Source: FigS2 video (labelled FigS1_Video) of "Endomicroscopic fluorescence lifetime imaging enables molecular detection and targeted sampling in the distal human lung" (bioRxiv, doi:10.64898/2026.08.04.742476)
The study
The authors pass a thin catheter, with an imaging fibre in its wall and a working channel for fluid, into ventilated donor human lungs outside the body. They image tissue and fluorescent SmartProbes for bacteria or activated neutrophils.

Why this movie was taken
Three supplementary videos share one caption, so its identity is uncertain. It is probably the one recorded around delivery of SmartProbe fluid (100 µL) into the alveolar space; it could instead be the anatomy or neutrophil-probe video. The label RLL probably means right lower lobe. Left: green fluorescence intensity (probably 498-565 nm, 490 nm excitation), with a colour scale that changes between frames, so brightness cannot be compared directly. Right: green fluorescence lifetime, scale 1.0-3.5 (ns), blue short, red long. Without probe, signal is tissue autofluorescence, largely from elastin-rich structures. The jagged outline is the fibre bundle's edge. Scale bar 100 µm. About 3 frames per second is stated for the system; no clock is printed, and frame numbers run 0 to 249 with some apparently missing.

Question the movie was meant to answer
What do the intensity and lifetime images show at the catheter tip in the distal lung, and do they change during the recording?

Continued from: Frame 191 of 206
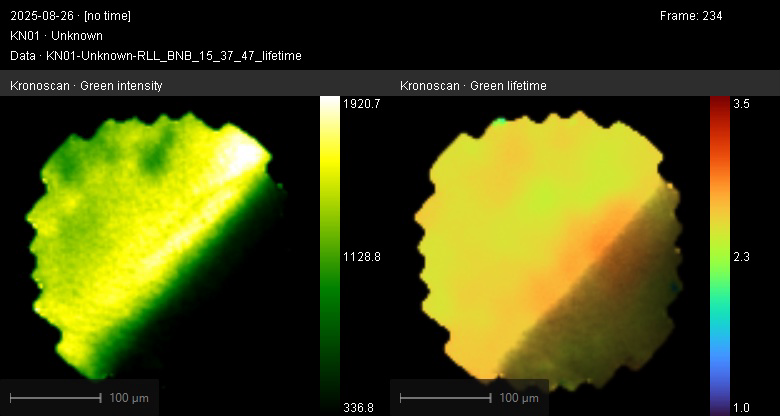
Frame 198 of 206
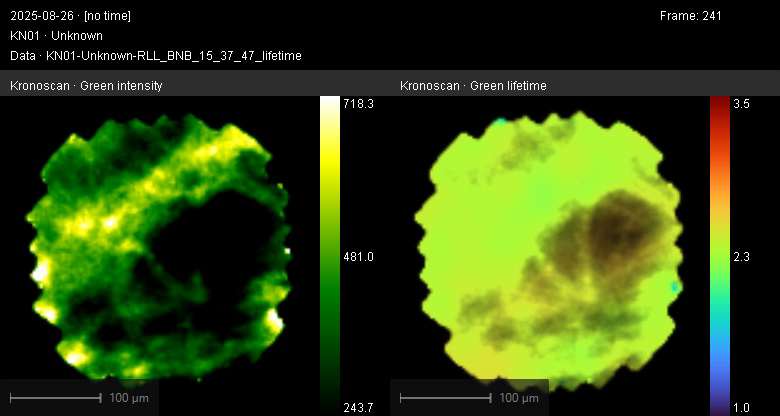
The lung has moved from wall contact back to an open gas-exchange scaffold, now framing the most convincing airspace so far. The wall's free edge advanced once more. Within one frame number the wall was gone, and the peak fell from about 1,880 to 635. The branching strands that replaced it then held nearly still for four or five frame numbers, so this is settled tissue rather than another lift into a dark field, and the catheter may have moved.

The rounded space they border, initially more than 170 µm long, approaches alveolar size. Its far side then closed in, bringing fine strands into view and leaving roughly 145 by 110 µm. This narrowing came despite a higher floor that would clip dim tissue, so septa probably folded inward or came into focus. It falls about 17 frame numbers after the last wall began to lift away, so breathing probably continues with smaller movement.

Mapped lifetime fell over several frames from about 2.5 to 2.3-2.4 ns, while a longer-lifetime patch stayed fixed where the wall's margin had been. Averaging with the departed wall explains both, so this is a mixture, activated probe is unnecessary here, and no bright fluid fills the space.

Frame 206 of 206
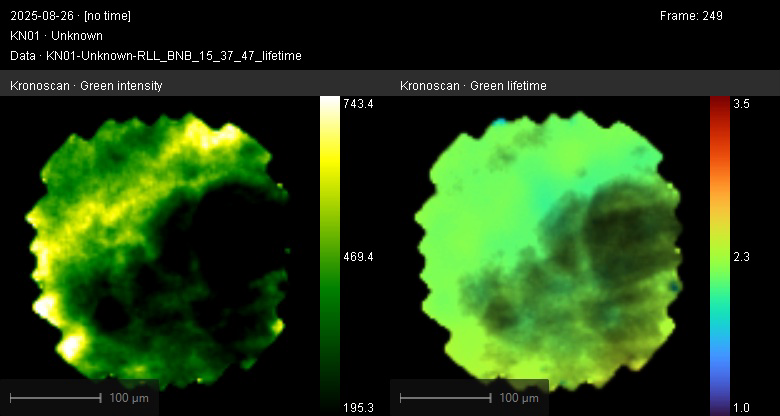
The lung tissue makes one last small adjustment, in step with the earlier breaths, then rests against the tip for the final six frame numbers, about 2 s at the stated rate. The airspace opens toward the side margin as its far rim retreats, and the fine tissue bordering it below fades despite a lower intensity floor, so septa probably parted or left focus. A slender strand still crosses it, and a 25 µm gap beside it keeps its shape.

Lifetime then steps down across the whole field, from about 2.3-2.4 to 2.1-2.2 ns, while peak intensity stays near 720-770. The step comes eight or nine frame numbers after the wall was last in view, just as its frames leave the average, so it marks no event in the tissue. The final 2.1-2.2 ns is therefore this scaffold's own value; separating the two gives about 2.8 ns for the departed wall. Open scaffold in a companion recording marked as the same lobe, about five minutes earlier by its file name, also reads 2.1-2.2 ns. No fluid visibly arrives. Overall, the movie shows elastin-rich tissue changing contact, probably with ventilation, more convincingly than SmartProbe activation.

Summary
In the distal lung, elastin and collagen form a stretchable scaffold around the airspaces and help drive recoil. Times assume 3 frames per second. Tissue movement repeats about every 17 frame numbers (5.7 s) for most of the recording, probably with the ventilator. From 0 to about 20 s, the scaffold's strands gave way to dense tissue and returned with each cycle, while the resting position drifted. By about 43 s, two compact short-lifetime bodies (2.0-2.3 ns) were rocking 40-50 µm per breath and creeping outward by roughly 20 µm each time, and the gap between septa opened and narrowed. At roughly 53-60 s a swing veered sideways and the rocking broke down: a dense sheet, then sparse strands, then a nearly dark field passed the tip. From about 60 to 80 s, walls met and left the tip at the same breath interval. An open scaffold around a large airspace then returned. Each lifetime map averages about eight frame numbers to either side, roughly one breath, so it cannot follow changes within a breath. Contact with moving tissue explains most of this, though catheter movement may contribute.

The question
Partly answered. Intensity shows elastin-rich septa and airspaces (frames 1, 177, 206), compact short-lifetime bodies (frame 108) and broad walls (frames 156-191). Intensity changes markedly, but mostly as different tissue meets the tip; bright material filled the view and then left (frames 156-163 and 166-174), so lasting bright fluid is not shown. Lifetimes stay within about 2.0-3.0 ns, the range reported for human lung autofluorescence, against 4.0 ns for one bacteria-bound SmartProbe (PMC6363193). The near-uniform lifetimes around frame 156 and the final step to 2.1-2.2 ns come largely from the averaging, not from events. No delivery moment is identifiable. One companion video does show sudden, field-filling fluorescence at 3.1-3.5 ns, so that one, not this, is probably the delivery recording; this one may be the anatomy or neutrophil-probe video. Weakly fluorescent fluid remains possible.

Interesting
1. The compact bodies (frames 82-134) had short lifetimes and moved with the tissue. They could be macrophage clusters, folded elastin or labelled cells. The published neutrophil probe is fluorescein-based, gives punctate signal inside neutrophils and did not label alveolar macrophages (PMC7806726), so bodies of 30 by 45 µm fit it poorly. Confidence that they are distinct is high; their identity is uncertain. Marking the site for CD68 and elastin staining, with a recording before any probe, would test this.

2. Neighbouring tissue deformed unequally: a strand moved less than 3 µm while the bodies swung 40-50 µm (frame 108), and the gap later widened from 40-50 to 70-80 µm. This could mean uneven septal compliance. Confidence is moderate, because contact and focus also change. Airway pressure synchronised with imaging, plus a breath-hold, would help.

3. The late wall reads about 2.8 ns once separated from its neighbours in the average, but the final scaffold reads 2.1-2.2 ns, like open scaffold in a companion recording from the same lobe. In frame 1 the strands' excess signal is also near 2.1-2.2 ns, over a diffuse 2.8-3.0 ns signal that fills the gaps. That longer signal may be cellular or collagen-rich wall, deeper tissue or dilute probe. Confidence in a real lifetime difference is moderate to high; its cause is uncertain. Unaveraged lifetimes, spectral imaging and second-harmonic imaging of matched tissue without probe could separate these.

